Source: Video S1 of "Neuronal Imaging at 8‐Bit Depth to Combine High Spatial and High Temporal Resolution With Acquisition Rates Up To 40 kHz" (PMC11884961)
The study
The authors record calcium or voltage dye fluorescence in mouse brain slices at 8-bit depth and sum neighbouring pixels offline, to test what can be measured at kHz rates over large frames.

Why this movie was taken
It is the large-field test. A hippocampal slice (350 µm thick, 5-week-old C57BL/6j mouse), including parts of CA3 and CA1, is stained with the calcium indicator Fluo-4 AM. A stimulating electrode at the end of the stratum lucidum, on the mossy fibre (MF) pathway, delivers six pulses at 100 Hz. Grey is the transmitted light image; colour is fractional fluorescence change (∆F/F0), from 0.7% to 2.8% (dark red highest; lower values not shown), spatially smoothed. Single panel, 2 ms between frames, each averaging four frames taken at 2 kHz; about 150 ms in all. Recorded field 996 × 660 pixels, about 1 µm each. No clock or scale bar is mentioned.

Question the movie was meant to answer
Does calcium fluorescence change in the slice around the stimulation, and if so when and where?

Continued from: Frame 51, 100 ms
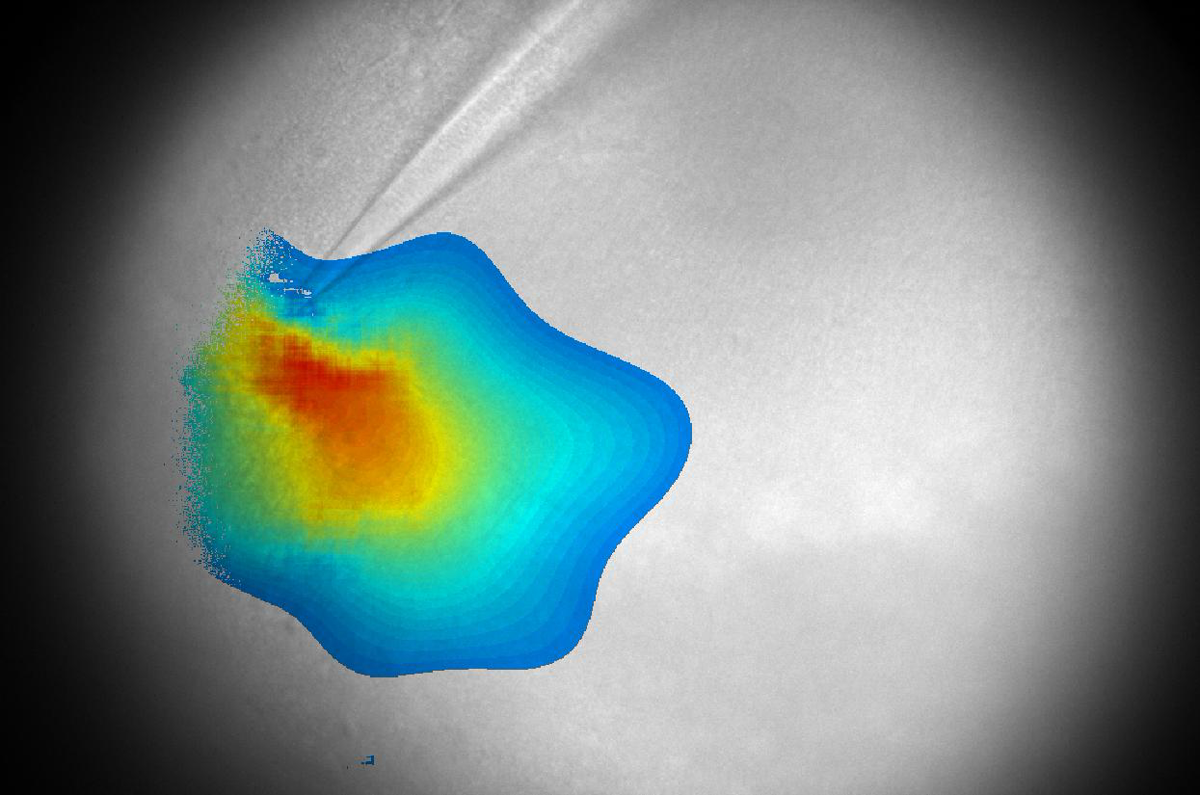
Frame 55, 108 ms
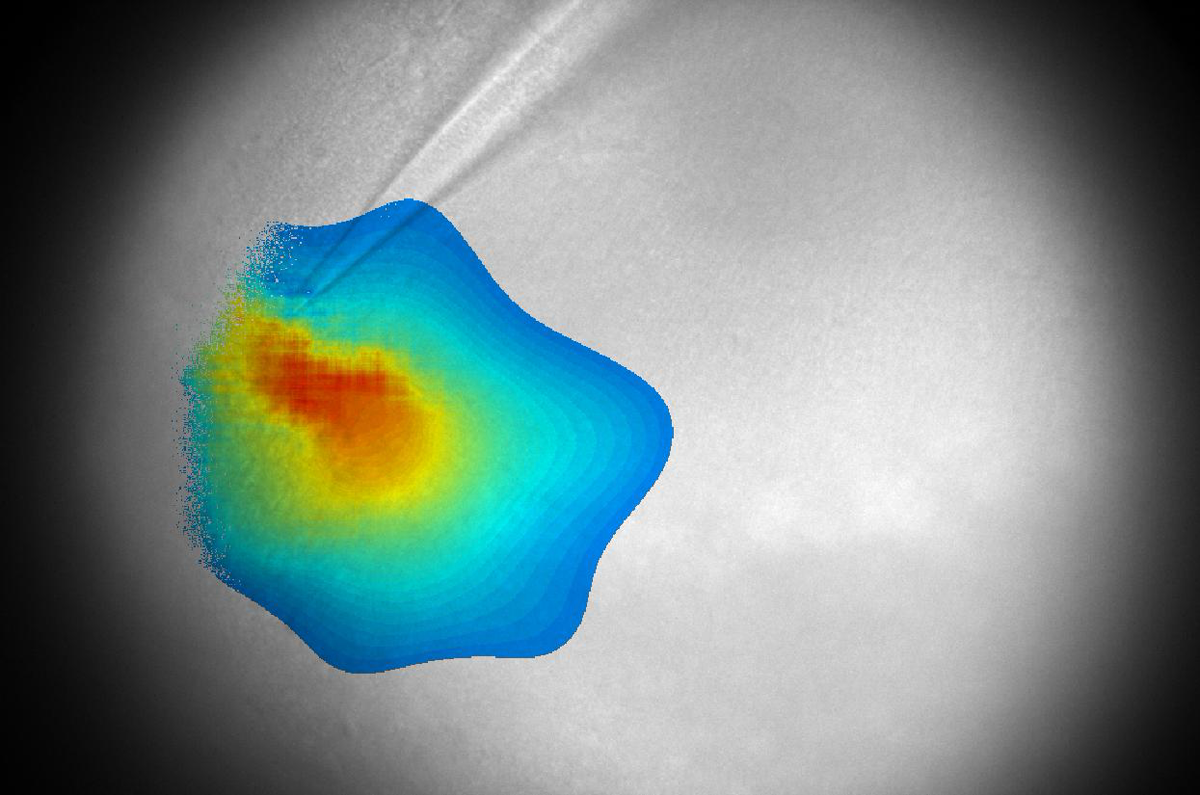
The stimulated CA3 tissue is in a slow recovery phase: about 28 ms after the probable last pulse, most of the accumulated calcium signal remains. Averaged along its length, the mossy fibre strip slips slightly by 102 ms and is then level to 108 ms. A core near the tip and farther along it dims at 102 ms and brightens again at 108 ms, but the change is within the noise. It is unlikely to be a new volley, because the strip as a whole does not step and the adjoining CA3 tissue fades a little with no later rise in sight.

Boutons, and any dendrites contributing, are probably extruding calcium through pumps and exchangers over a time much longer than the pulse interval, with Fluo-4 itself binding calcium and prolonging the decay. Fluctuations here, with no stimulus, are about as large as the dips I saw between pulses, so those dips are weak evidence for a separate fast phase of clearance.

The edge toward presumed CA1 holds until 106 ms, then slips back about 15 µm, so activity is still not spreading. Changes around the tip and shaft remain cutoff flicker.

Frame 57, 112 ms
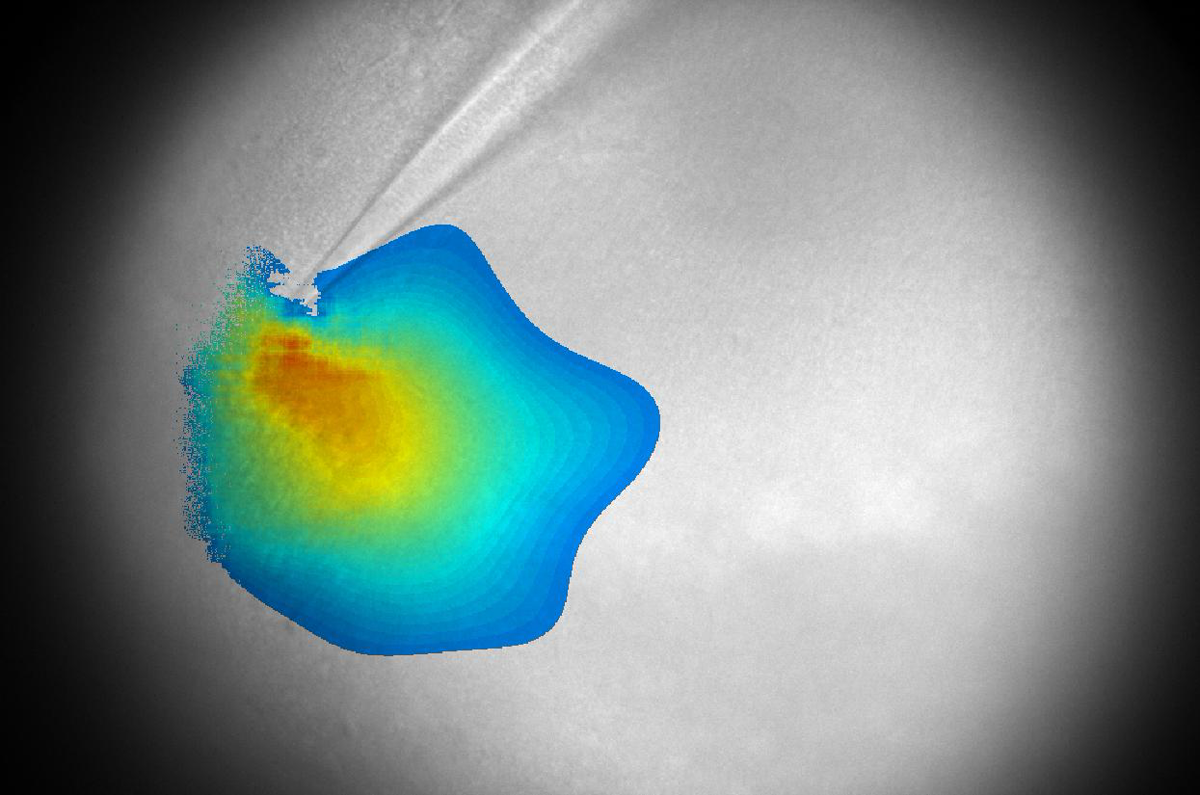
The mossy fibre strip and the adjoining CA3 tissue are now losing calcium signal together, in two successive steps, about 32 ms after the probable last pulse. The strip's farther part dims first, by 110 ms. By 112 ms its high-calcium core is reduced to a small remnant beside the electrode tip, while the neighbouring tissue fades too. Part of this drop probably just removes the 108 ms rebound, which was therefore not renewed spiking.

The parallel fall suits calcium being extruded throughout the responding tissue, from boutons and any contributing dendrites, with Fluo-4 slowing the visible decay. It gives no support for a CA3 source that outlasts the strip, although two frames cannot establish different clearance rates.

The edge toward presumed CA1 withdraws about 10 µm, and the opposite flanks mostly shrink as well, so weak signals are sinking below the cutoff. The gap reopening at the tip is the familiar threshold flicker.

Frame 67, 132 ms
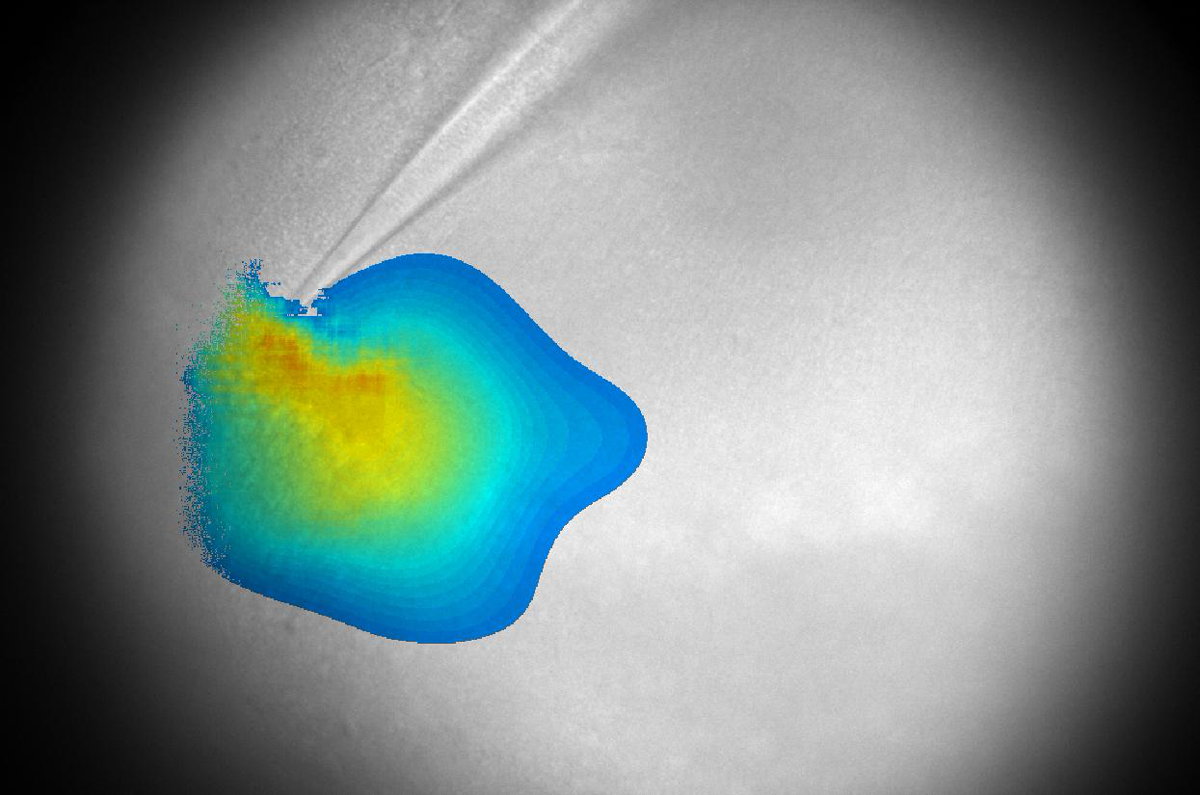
The stimulated CA3 tissue continues its slow calcium recovery, with most of the signal remaining about 52 ms after the probable last pulse. The mossy fibre strip does not fall evenly: its high-calcium core drops by 116 ms, then fluctuates with little further net loss. By 132 ms two moderately high remnants lie about 90 µm apart along the strip, one near the electrode tip. Brief rebounds near the tip show no 10 ms rhythm, so renewed volleys are unlikely.

Boutons and any contributing dendrites are probably still extruding calcium, while Fluo-4 unbinding adds its own lag. The highest signal favours the adjoining tissue at 116 ms but the strip near the tip at 122 ms, so their clearance rates still cannot be separated.

The edge toward presumed CA1 regains about 12 µm by 122 ms, so its withdrawal at 112 ms was not steady; it ends about 10 µm behind that position, with flanking lobes also smaller. A distant isolated patch soon vanishes, leaving no evidence of sustained CA1 recruitment.

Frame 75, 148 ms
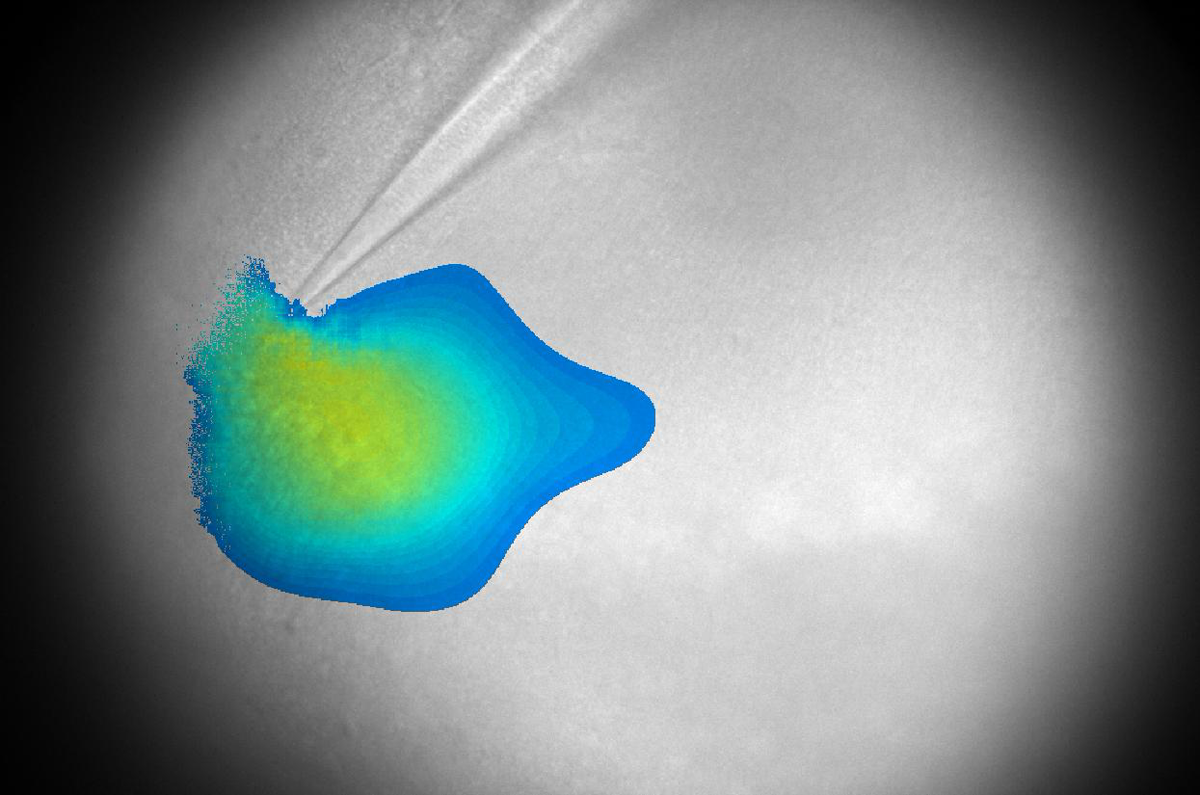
The stimulated CA3 tissue keeps clearing calcium, and the mossy fibre strip and its surroundings now fade in step. Both moderately high remnants fade: the one near the electrode tip dims by 134 ms, rebounds at 138 ms, then declines, and by 148 ms a broad mid-scale plateau spans the strip and the nearest adjoining tissue. It looks as if the strip has lost its lead, but since 132 ms the strip and adjoining tissue have each lost about 13 to 14% of their signal, so the strip stays proportionally about 15 to 20% higher than its immediate surroundings. Similar fractional loss gives no sign that boutons clear faster than CA3 dendrites and somata; Fluo-4 unbinding, shared by both, may help set the common pace.

From about 2.6% at 82 ms to roughly 1.6% now, the strip has lost a little over a third of its peak signal. Pumping and Fluo-4 unbinding therefore remain incomplete about 68 ms after the probable last pulse.

The edge toward presumed CA1 ends about 7 µm farther out, within its usual flicker, while the flank opposite the electrode withdraws about 25 µm. Distant CA1 shows no sustained response above the cutoff.

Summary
Mossy fibres excite CA3 pyramidal cells through large, facilitating synapses. Here the tissue was below the 0.7% cutoff until 30 ms. Calcium first appeared in a strip beside the electrode tip at 32 ms, then rose in steps near 40, 50, 60, 70 and 80 ms. That 10 ms rhythm matches six pulses at 100 Hz and suggests synchronous fibre spikes, each adding calcium before the last load had cleared. The strip reached the top of the scale at 82 ms and showed no convincing seventh step. Adjoining tissue toward the cell layer and CA1 stepped too, but later: averaged over the pulses at 50 to 80 ms, it reached half its rise about 1 to 2 ms after the strip. After 70 and 80 ms it was flat while the strip jumped, then rose in the next frame. That delay suits CA3 cells driven through synapses. Recovery after 92 ms was slow, with a time constant near 150 ms, leaving about 1.6% in the strip at 148 ms. Distant CA1 showed no sustained response. In similar slices glutamate receptor block left about half the signal at the stimulated site and a third or less 100 µm away, and tetrodotoxin removed the rest (PMC11727817), so the fast signal is probably neuronal and the surround mainly synaptic.

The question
Yes. Fluorescence changes around the stimulation, and the movie answers this clearly for the strong local response. It is visible from 32 ms, steps with the pulses, peaks near 82 ms and decays incompletely by 148 ms. It is highest beside the tip in presumed stratum lucidum and spans roughly 430 µm at 84 ms, reaching about 350 µm from the tip toward presumed CA1. The 0, 80, 82, 98 and 148 ms frames show rest, the strip's step, the surround's later step with the peak, and recovery. The outer limit is only partly answered: cutoff, smoothing and scatter blur it, and the dim margin is noisy. Absence of signal in distant CA1 does not prove silence. The movie itself does not identify cell types.

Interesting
1. The surround lags the strip by 1 to 2 ms at each of the four pulses from 50 to 80 ms, with a sharp spatial border between early and late tissue. Spike conduction over 100 µm should take about half a millisecond (PMC5526655), and fixed smoothing adds no delay, so synaptic drive of CA3 dendrites and somata is the simplest reading. Confidence is moderate: this is one trial at 2 ms steps. The unaveraged 2 kHz frames, with and without glutamate receptor block, would test it.

2. The strip and adjoining tissue lose calcium signal at similar fractional rates after the train, so the strip's shrinking lead does not show faster clearance in boutons. The small dips between pulses are no larger than later noise, so a separate fast clearance phase is possible but unproven. Single pulses recorded with a lower-affinity dye would test both points.

3. The response stops short of distant CA1. In the companion bicuculline movie, from what looks like another slice, the response spreads across about 700 µm and covers about twice the area; earlier work found the same contrast and attributed it to feedforward and feedback inhibition (PMC11727817). Inhibition therefore probably confines the response here. Confidence is moderate, because this pair does not compare one slice before and after the drug. Between 84 and 148 ms the flanks retreat by about 70 µm but the edge toward presumed CA1 by only about 35 µm; longer-lasting calcium along dendrites or collaterals, uneven dye loading or flicker could each explain that.

